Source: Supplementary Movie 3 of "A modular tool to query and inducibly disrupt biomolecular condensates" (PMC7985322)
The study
The authors attach a small binding tag (FRB) to proteins that can assemble into condensates in cultured mammalian cells. They then use a chemical dimerizer such as rapamycin to bring a second protein carrying FKBP to that tag, and test what this does to the tagged protein's distribution.

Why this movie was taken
It applies the approach to CRY2olig, a mutant, truncated Arabidopsis photoreceptor that self-associates in blue light. A live HEK293T cell expresses CRY2olig-FRB-mCherry and FKBP fused to a non-fluorescent mCherry mutant (K70N). Single panel, greyscale, mCherry channel: the signal reports CRY2olig-FRB-mCherry only; the FKBP partner is not visible. Blue light is pulsed (488 nm, 100 ms every 30 s), and 333 nM rapamycin is added 5 min after blue light onset. Printed labels mark time in seconds, "488 nm" and "+ rapamycin". The clock runs from 0 to 480 s over 17 frames, so about 30 s apart if evenly spaced. The first frame has no 488 nm label, so the exact moment of light onset on this clock is unsure. No scale given.

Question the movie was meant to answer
Does the distribution of CRY2olig in the cell change during blue light, and again after rapamycin; if so, when and where?

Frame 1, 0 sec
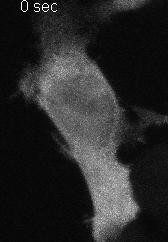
CRY2olig-FRB-mCherry is spread evenly through this HEK293T cell with no clusters, as expected of a photoreceptor that is still mostly monomers or small, freely diffusing oligomers. The protein fills the cytoplasm out into the long lower process. It is somewhat dimmer in a large oval in the cell body, which is probably the nucleus, with darker patches inside that may be nucleoli. The fusion therefore seems to be present in both compartments, though out-of-focus cytoplasm could add to the nuclear signal.

CRY2 carries a flavin (FAD). In other work, blue light excites this flavin and changes the protein's conformation so that neighbouring molecules bind each other; the olig mutation strengthens this, and the active state takes many minutes to decay in the dark. Pulses every 30 s should therefore keep the pool active, and clustering would gather the even haze into bright puncta while draining the surrounding cytoplasm.

Rapamycin will then bridge FRB to FKBP, attaching the unseen, soluble mCherry(K70N) partner to each CRY2olig. That bulky cargo might loosen the assemblies, or simply be carried into them. With no 488 nm label yet, this frame serves as the baseline, and its smoothness argues against clustering caused by overexpression alone.

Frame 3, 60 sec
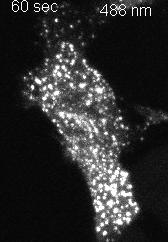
CRY2olig-FRB-mCherry has condensed into clusters within one to two imaging intervals of blue light. By 30 s, the first time point labelled 488 nm, small puncta already dot the cell body, the long process and the thin edges. By 60 s they are brighter and many are larger, while the haze between them has dimmed, so existing molecules are being gathered up; new synthesis would be far too slow.

The near-simultaneous appearance suggests that photoactivated proteins nucleate wherever they are, with no single assembly site. The puncta then probably grow by capturing diffusing oligomers and by merging, though fusions cannot be followed at 30 s spacing.

The putative nuclear area keeps a dim, relatively smooth patch with fewer puncta around it. A band of fine clusters crosses the lower part of the oval, so the nucleus may be smaller than I suggested, or cytoplasm may overlie it. Rapamycin is still absent, so this is the response to light alone.

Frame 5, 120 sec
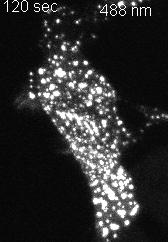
CRY2olig-FRB-mCherry has moved from nucleating clusters to coarsening them. In the broad lower process, the many small puncta of 60 s give way to fewer, larger bodies with darker cytoplasm between them, so clusters are probably colliding and joining while still capturing the remaining soluble protein. Several of these bodies are elongated or lobed at 120 s rather than round. That would fit sticky, slowly relaxing assemblies that adhere without fully fusing, although saturated signal could make close neighbours look joined.

The narrower middle of the cell lags, then sharpens from grainy haze into distinct puncta, and a neighbouring cell's thin process does the same. Less local protein could explain the delay.

The smooth patch I took for nucleus now contains puncta too, so either nuclear protein clusters later or overlying cytoplasm contributes; its boundary remains unsure. The streaky band beside it persists, perhaps clusters confined along the nuclear edge. All of this is still light alone.

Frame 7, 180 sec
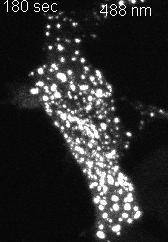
CRY2olig-FRB-mCherry is still coarsening under blue light, but the fast phase is over: this minute mostly rearranges clusters that already exist. The change is clearest where cytoplasm is thin. A string of small puncta at the cell's side gives way to two brighter ones, and the neighbouring cell's process also keeps fewer, more widely spaced bodies. Joining or capture probably explains this, though some puncta may simply have left the focal plane.

In the upper cell body, a lobed cluster seen at 120 s is replaced by separate puncta at 150 s, then a compact, elongated body lies nearby at 180 s. Clusters therefore probably touch, part and regroup. Many bodies in the lower process now look rounder and better separated, so some elongated shapes I noted earlier may have been close neighbours rather than slowly relaxing fusions.

The streaky band beside the putative nucleus persists with chunkier pieces, suggesting clusters there are crowded or confined. Without rapamycin, no cluster dispersal is evident.

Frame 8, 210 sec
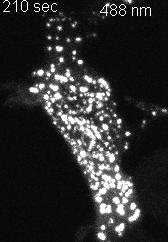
CRY2olig-FRB-mCherry has nearly stopped draining its soluble pool, so under continued light pulses the clusters now mainly shift and join. The haze between them in the lower process is about as dim as at 180 s, and no new wave of puncta appears. That haze is still a little over half its level before light; glow from nearby clusters adds to it, but a sizeable pool of small, unclustered protein probably remains in balance with the clusters.

At the end of the lower process, bodies that were separate and round now sit in pairs and lobed groups, and a curved chain lines the margin. They touch without rounding into single drops within 30 s, which again favours sticky, slowly relaxing clusters and weakens my reading of the rounder bodies at 180 s, although saturation can still make close neighbours look fused.

At the upper shoulder, scattered puncta are replaced by a curved row along the cell edge, while the margin beside the upper process seems drawn inward. Cell movement probably carries and crowds clusters there. The streaky band resolves into near-parallel strands, consistent with confinement by the nucleus, organelles or cytoskeleton. Rapamycin is still absent.

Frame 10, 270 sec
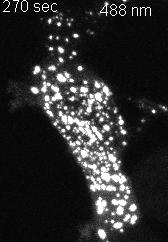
CRY2olig-FRB-mCherry is now close to a clustered steady state: with the haze between bodies still dim, the cell mainly rearranges assemblies it already has. Several puncta in the upper process and bodies in the upper cell body remain recognisable across this minute, so individual clusters persist under repeated light pulses.

Contacts between clusters have different outcomes. The curved row at the upper shoulder shortens into a few compact bodies, probably by joining, whereas the chain at the lower margin becomes separate rounded bodies within 30 s. That second case weakens my use of this chain as evidence for sticky, slowly relaxing fusion; some of it was probably neighbours in transient contact. Nearby in the lower process, other bodies gather into a lobed group.

The near-parallel strands beside the putative nucleus barely move, supporting local confinement. Rapamycin is still unlabelled, so this stable clustered state is the reference for judging its effect.

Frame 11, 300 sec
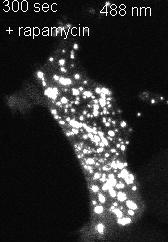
CRY2olig-FRB-mCherry is still fully clustered as the rapamycin label first appears, so this frame shows the cell at or just after drug addition. Rapamycin still has to enter the cell and link FKBP to FRB, which in other work takes from seconds to minutes. If the label marks addition, five minutes after light onset, the light began near clock zero.

The cell deforms sharply. The upper cell body and its clusters shift toward the lower process, several times further than in any earlier 30 s, while the lower process stays put and the neighbour's process moves the other way. Stage drift cannot do this; adding drug probably disturbed the cells. Clusters along the shoulder beside the upper process gather into one large lobed mass, so this crowding cannot be credited to FKBP recruitment.

The thin, cluster-free sheets of cytoplasm at the shoulder and lower end were already there before the label, so they are spreading cell margins rather than a drug effect. Haze in the lower process and its sheet rises slightly, by about a fifth to a third, while haze in the cell body does not; this could be the first release, or a slight focal change. The strands beside the putative nucleus persist.

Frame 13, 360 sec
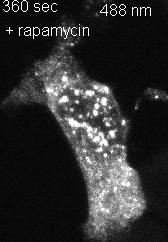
CRY2olig-FRB-mCherry clusters are dissolving under continued blue-light labelling, within 30 to 60 s of the rapamycin label. In the lower process, the large bodies are smaller and dimmer by 330 s, and by 360 s nearly all have given way to grainy haze. The thin margins at the shoulder and lower end also fill with haze. Rising haze, with total signal nearly unchanged, means protein is released rather than bleached, and still-sharp clusters elsewhere argue against defocus.

Rapamycin probably couples soluble FKBP-mCherry(K70N) to CRY2olig, and this bulky partner hinders self-association or makes the assemblies more soluble. The partner is unseen, and this movie shows no drug-only control. In the paper's companion movie of a related construct, a visible mCherry-FKBP briefly lights up cytoplasmic clusters just before they dissolve, which fits recruitment first and loosening second.

Dissolution is uneven: the upper process and the neighbour's process also lose puncta, whereas the central oval keeps bright clusters against a dark background, and the strands persist almost undimmed. This contrast strengthens my reading of the oval as nucleus and its clusters as nuclear. The partner may act later there, or nuclear clusters may be more stable.

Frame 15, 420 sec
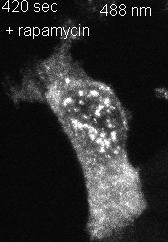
CRY2olig-FRB-mCherry has now almost completely dissolved in the cytoplasm while staying clustered in the probable nucleus, with blue light still labelled on. The lower process loses most of its last grains and puncta to a haze as bright as before light, though still slightly grainier, so small assemblies may remain. Clusters at the shoulder and cell edge fade over the same minute, slower than those in the lower process, and the neighbour's process also loses its bright punctum. One bright body just above the oval persists.

Inside the oval, most clusters keep their positions and lose only about a tenth of their contrast, although saturation at their centres hides part of the loss. Slow release has therefore begun there too.

Rapamycin is small and membrane-permeant. A simple shortage of nuclear FKBP is doubtful, because in the paper's companion movie of a related construct mCherry-FKBP fills nuclei about as strongly as cytoplasm, yet nuclear clusters also outlast cytoplasmic ones. Nuclear clusters may be held more firmly; in HeLa cells CRY2olig gathers at nuclear speckles [PMC5482817]. The strands also persist along the border of the oval, which suggests they lie within the nucleus or against its edge rather than in open cytoplasm.

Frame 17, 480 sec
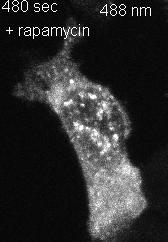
CRY2olig-FRB-mCherry keeps leaving the clusters in the probable nucleus, now visibly, but much more slowly than it left those in the cytoplasm. The loss is uneven: by 480 s some clusters in the upper and central oval have lost about a quarter to a third of their contrast since 420 s, while others barely dim. Far fewer are saturated, and the bordering band loosens into patchy signal. The space between them hardly brightens, but average signal across the oval holds steady, which favours slow spreading of protein over bleaching. The cell also changes shape, so a focal shift may contribute.

This gradual loss shows that nuclear clusters are not simply resistant. It would fit rapamycin-bound FKBP building up in the nucleus later than in the cytoplasm, or clusters there that exchange their molecules more slowly; this movie cannot separate the two.

The lower process stays almost uniformly hazy under continued light labelling, so cytoplasmic dispersal holds. One bright body above the oval and a few faint puncta in the upper cell body remain, so dissolution there is incomplete.

Overall, light clusters the protein within a minute, and rapamycin largely reverses this in the cytoplasm within about two minutes, while nuclear reversal is unfinished.

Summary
CRY2olig-FRB-mCherry begins as a diffuse protein throughout the HEK293T cell (0 s). In other work, blue light excites its flavin and makes neighbouring molecules bind each other. Here puncta form throughout the cell by 30 s and brighten by 60 s as the surrounding haze drains, so existing molecules are being gathered. From about 60 to 180 s clusters coarsen, probably by capture and joining. The haze then levels off at roughly half its starting brightness, and to 270 s clusters mostly persist and rearrange.

The rapamycin label appears at 300 s, as the upper cell body shifts abruptly. With light pulses still labelled, cytoplasmic clusters shrink by 330 s, and the lower process is mostly haze by 360 s and nearly even by 420 s. The returning haze, with total signal nearly constant, indicates release rather than bleaching. Rapamycin probably attaches the unseen FKBP-mCherry(K70N), a soluble partner that makes assembly less favourable. Clusters in the central oval, probably the nucleus, fade gradually and are only partly lost by 480 s.

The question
Yes, the distribution changes twice, and the movie answers this clearly for the cytoplasm. Diffuse protein at 0 s becomes clustered across the whole cell by 30 to 60 s and remains so through 270 s. After the 300 s label, clusters disperse first in the lower process (330 to 360 s), then at the shoulder and edges (by 420 s). For the probable nucleus the answer is partial. Several of its clusters can be followed back to 30 to 60 s, so they form about when cytoplasmic ones do; they then dim slowly from about 330 to 360 s, and most are still visible at 480 s. No nuclear marker confirms the location. The mechanism is not tested, because the partner is invisible and there is no rapamycin-only, vehicle or FKBP-free control. Essentially one cell is shown.

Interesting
First, clusters in the central oval dissolve later than cytoplasmic ones. Simple scarcity of nuclear FKBP is doubtful: in the paper's companion movie of a related construct, mCherry-FKBP fills nuclei about as strongly as cytoplasm, yet nuclear clusters outlast cytoplasmic ones by roughly 100 s. Drug-bound partner may build up later in the nucleus, or nuclear clusters may be held more firmly, for example at the nuclear speckles where CRY2olig gathers in HeLa cells [PMC5482817]. The delay is clear, its cause a guess. Speckle and nuclear markers, a visible partner and an NLS-tagged FKBP would separate these.

Second, cytoplasmic clusters disperse within about a minute under activating light, although active CRY2olig decays slowly in the dark in other work. Contacts between molecules may therefore exchange quickly, letting the partner shift the balance without switching the photoreceptor off. In the companion movie the partner briefly enters clusters before they dissolve, which fits. I am moderately confident; FRAP before rapamycin, and a partner-size series, would test it.

Third, a band of closely packed strands along the lower border of the oval barely moves under light and outlasts most cytoplasmic clusters. It could mark clusters trapped in a nuclear fold, along the envelope or between organelles. The persistence is fairly sure, the location uncertain. Z-stacks with lamin, chromatin and organelle markers would resolve it.

